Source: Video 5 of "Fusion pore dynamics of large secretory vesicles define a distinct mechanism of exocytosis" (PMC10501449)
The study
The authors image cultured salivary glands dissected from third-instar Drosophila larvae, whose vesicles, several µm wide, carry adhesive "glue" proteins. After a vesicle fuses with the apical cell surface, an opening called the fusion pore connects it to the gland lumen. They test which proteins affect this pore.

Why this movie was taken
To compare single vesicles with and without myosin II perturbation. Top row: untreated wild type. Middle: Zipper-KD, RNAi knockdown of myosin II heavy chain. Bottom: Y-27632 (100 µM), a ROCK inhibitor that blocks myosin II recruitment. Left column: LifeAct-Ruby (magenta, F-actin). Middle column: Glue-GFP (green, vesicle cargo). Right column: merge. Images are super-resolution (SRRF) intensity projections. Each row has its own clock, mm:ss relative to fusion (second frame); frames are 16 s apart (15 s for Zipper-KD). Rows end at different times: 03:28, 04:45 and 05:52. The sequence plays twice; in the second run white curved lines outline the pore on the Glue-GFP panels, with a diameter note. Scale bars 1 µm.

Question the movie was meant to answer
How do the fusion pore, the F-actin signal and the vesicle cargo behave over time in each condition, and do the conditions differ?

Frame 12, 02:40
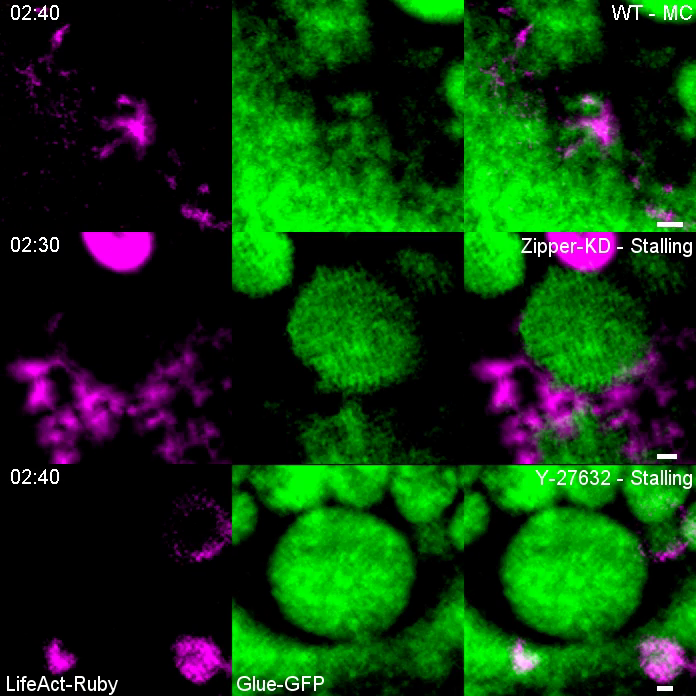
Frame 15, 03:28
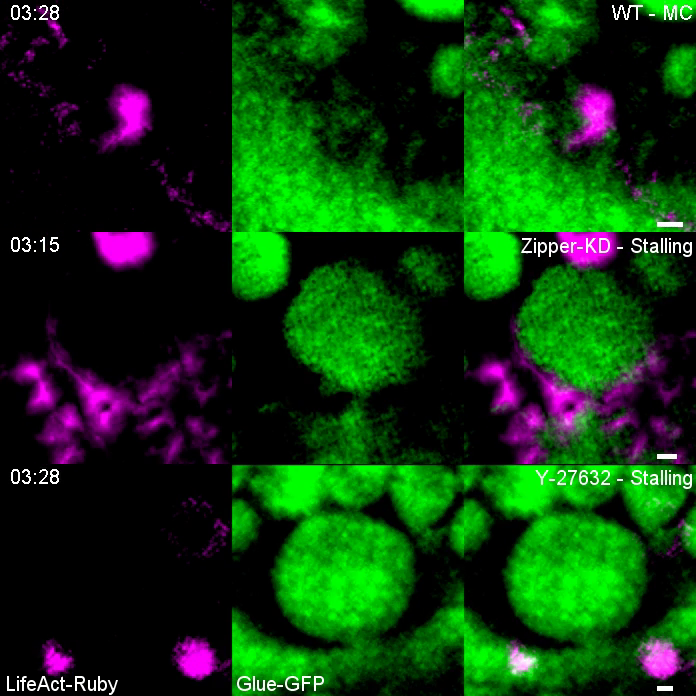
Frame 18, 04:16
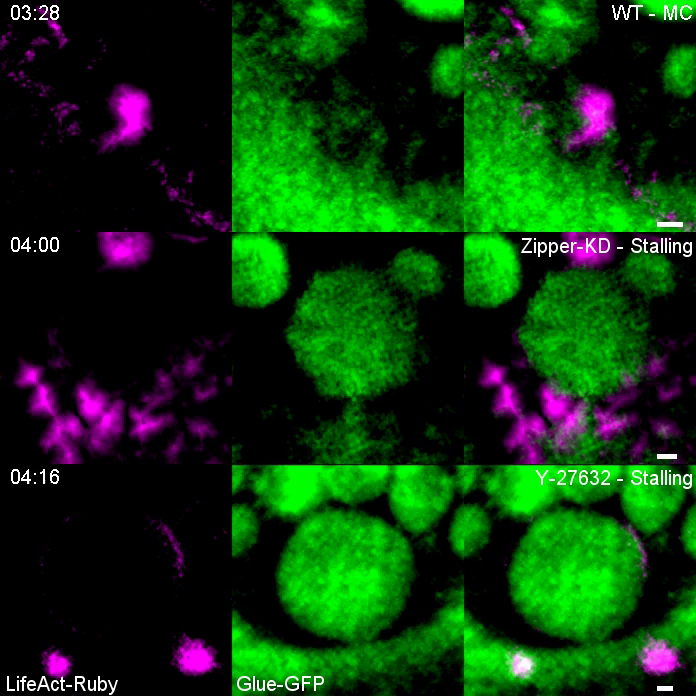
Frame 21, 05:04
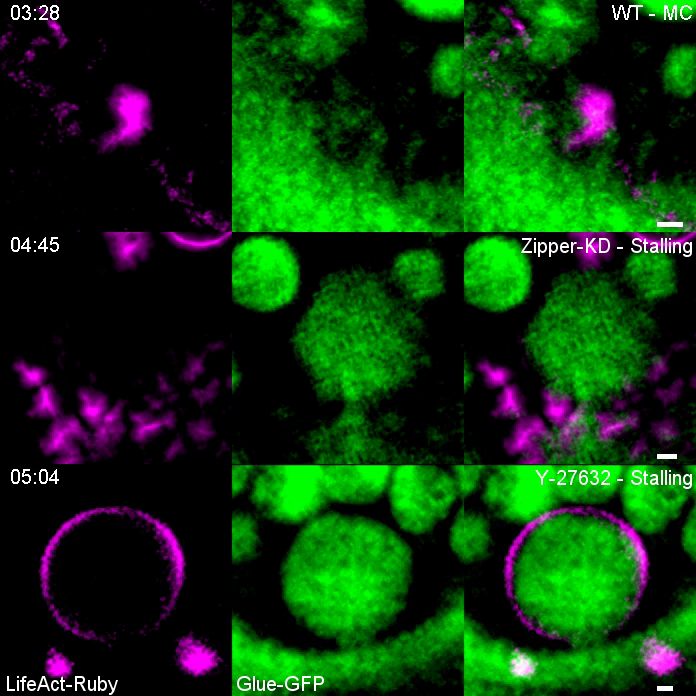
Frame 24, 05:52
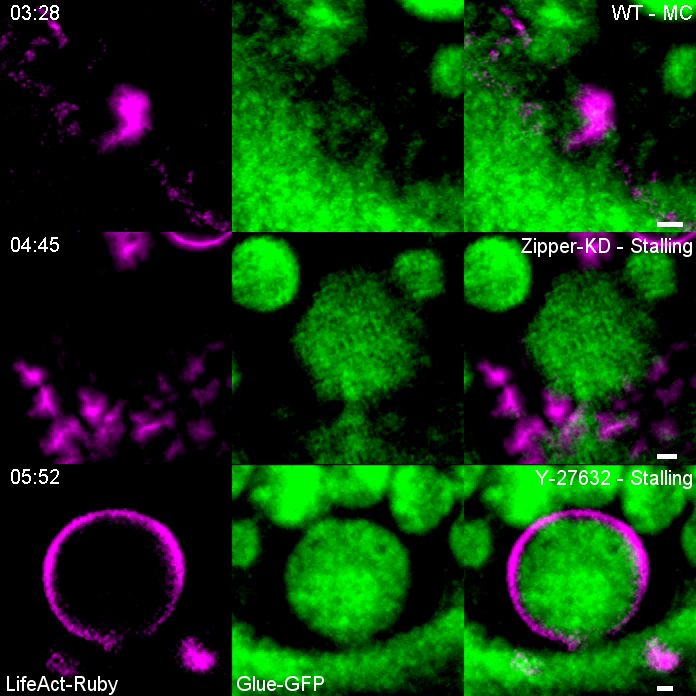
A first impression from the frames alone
The late actin coat starts on the flank next to a neighbour whose coat has just vanished. Frames: the upper neighbour's LifeAct-Ruby ring fades to specks by about 03:44. The first specks and arc on the central vesicle appear at 04:00-04:16 on the flank facing that neighbour. They spread around most of the rim by 04:48, and that flank is still the brightest and thickest at 05:52. The pore region is coated last. In wild type the specks appear scattered around the rim and close within about one frame. Inference: a local cue may trigger the delayed coat, such as recycled nucleators, shared Rho/formin activity, or membrane contact with the dismantling vesicle. It would then spread as a slow wave instead of starting globally. The first specks could also be the neighbour's last remnant, and the match in place and time could be chance.

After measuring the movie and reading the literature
Actin coat appears unevenly; neighbour link is unproven
In one drug-treated salivary gland vesicle, the late actin coat shows up about one frame earlier, and stays thicker, on the side facing a fading coated neighbour, but one vesicle cannot show that the neighbour triggers it, and lopsided coat onset also occurs in three of eight vesicles in the paper's other movies, one of them with no coated neighbour in view.

The tests that would decide the reader's idea could not be run: there is only one ROCK-inhibited vesicle, in one projection, with no Rho sensor. What follows is therefore a firm observation and an untested cause.

When a glue vesicle fuses with the apical surface of the larval salivary gland it normally acquires an actin coat within about a minute. In this Y-27632 vesicle the coat arrives after four minutes, and it does start on the side facing a neighbour whose own coat has gone. At 04:00 and 04:16 the new signal sits at 25-26 degrees and the neighbour at 23-26 degrees. The arc follows the vesicle rim, grows into the coat, and that flank stays thickest. Two details need correction. Specks at or before 03:44 cannot be told from neighbour signal present since frame 8. And the neighbour was at half intensity by frame 10, almost two minutes before onset.

The interpretation does not follow. A wave from the facing flank should reach the top before the far side; instead the far side appears first (1.4 versus 0.2 units at frame 19). The far-side curve fits a 16 s lag or near-equal growth clipped by the display, and the movie cannot separate them, although the lower-left sector favours a real delay. Figure 3C, at gentler contrast, shows what appears to be this vesicle at 04:30 with its upper rim already coated. Another coated body nearby also faded, yet the flank facing it was coated last.

In four other movies, 3 of 8 vesicles began clearly unevenly, and one of these, a wild-type stalled vesicle, had no coated neighbour in view. None clearly began facing a fading neighbour; one was ambiguous. Against my reading, four of the eight showed no clear single start, and a CK666 vesicle became thickest beside an actin-rich mass.

Directional coat assembly is already published for this gland, originating at the plasma membrane (PMC4686765), and the accepted trigger is membrane mixing after each fusion (PMC7348895). What is left is one treated vesicle whose coat starts away from the pore. I put coincidence with the vesicle's own unevenness at about 0.65 and a neighbour cue at about 0.1. Onset maps in 3D for many treated vesicles would decide.

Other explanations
1. Local cue from the dismantling neighbour: about 0.12. For: close match in place, onset follows the neighbour's loss; Video 4 right thickest beside an actin-rich mass. Against: far side before top; the fading lower-right body elicits nothing; in Video 2 row 2 the bright upper-right coat elicits no early coat (it was not fading much: 1513 to 1340 units, frames 14-16, a check, so this is weak evidence).
2. True angular delay from the vesicle's own geometry: included in the best explanation. For: lower-left lag, pore side last. Against: Video 2 row 2, Video 3 row 4 and partly Video 4 begin at or near the pore.
3. Neighbour remnant: adequate up to frame 16, not for frames 17-18, where the arc follows the vesicle rim and grows into the coat.
4. Drift or focus change: rim centre moves under 4 px over frames 19-24 and the lower-left spot 1-2 px over frames 15-20; does not create the arc, though z movement is untested.
5. Start outside the imaged planes: untested, cannot be excluded.

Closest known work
Nearest opened: PMC4686765 (Tran 2015; passages): 4D imaging in this gland reports actin recruited directionally to fused vesicles, originating at the plasma membrane. Same: spatially uneven onset. Differs: untreated, starts at the plasma membrane, no neighbour effect. What is left as new: one ROCK-inhibited vesicle whose coat first appears away from the pore, pore side last. Others: PMC10038153 (opened passages): fusion-to-coat delay 53.8 +/- 44.2 s, no neighbour relation in the passages read. PMC7348895 (review, opened passages): membrane mixing after fusion triggers the coat. PMC4359923 (abstract only): coats on lamellar bodies. PMC4398993 could not be opened. Searches for a neighbour-triggered coat found none among the results shown.

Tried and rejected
Outward wave from the facing flank: not seen in this plane. Specks at 03:44 as coat onset: not separable from neighbour signal. 'Scattered' onset as the wild-type rule: Video 3 row 4 starts as a streak at the pore corner, though Video 3 row 3 does begin scattered all round as the reader said; the main wild-type vesicle at frame 6 is uneven (1.7 to 8.9 by sector), with apical actin contaminating the lower ones. Video 2 row 2 as a second case: onset at 03:28 peaks at 270-300 deg, on the pore side; a weak neighbour lies near -27 deg (by eye) and fell only from 391 to 321 units, so ambiguous. Video 2 row 3: coated all round within one frame, right flank overlapped by a bright neighbour. Green-threshold segmentation merged with other vesicles and was discarded. Video 4 values at 60-90 deg include caption text and were ignored. My earlier count of 4 of 7 uneven vesicles was wrong on recount and is replaced by 3 of 8.

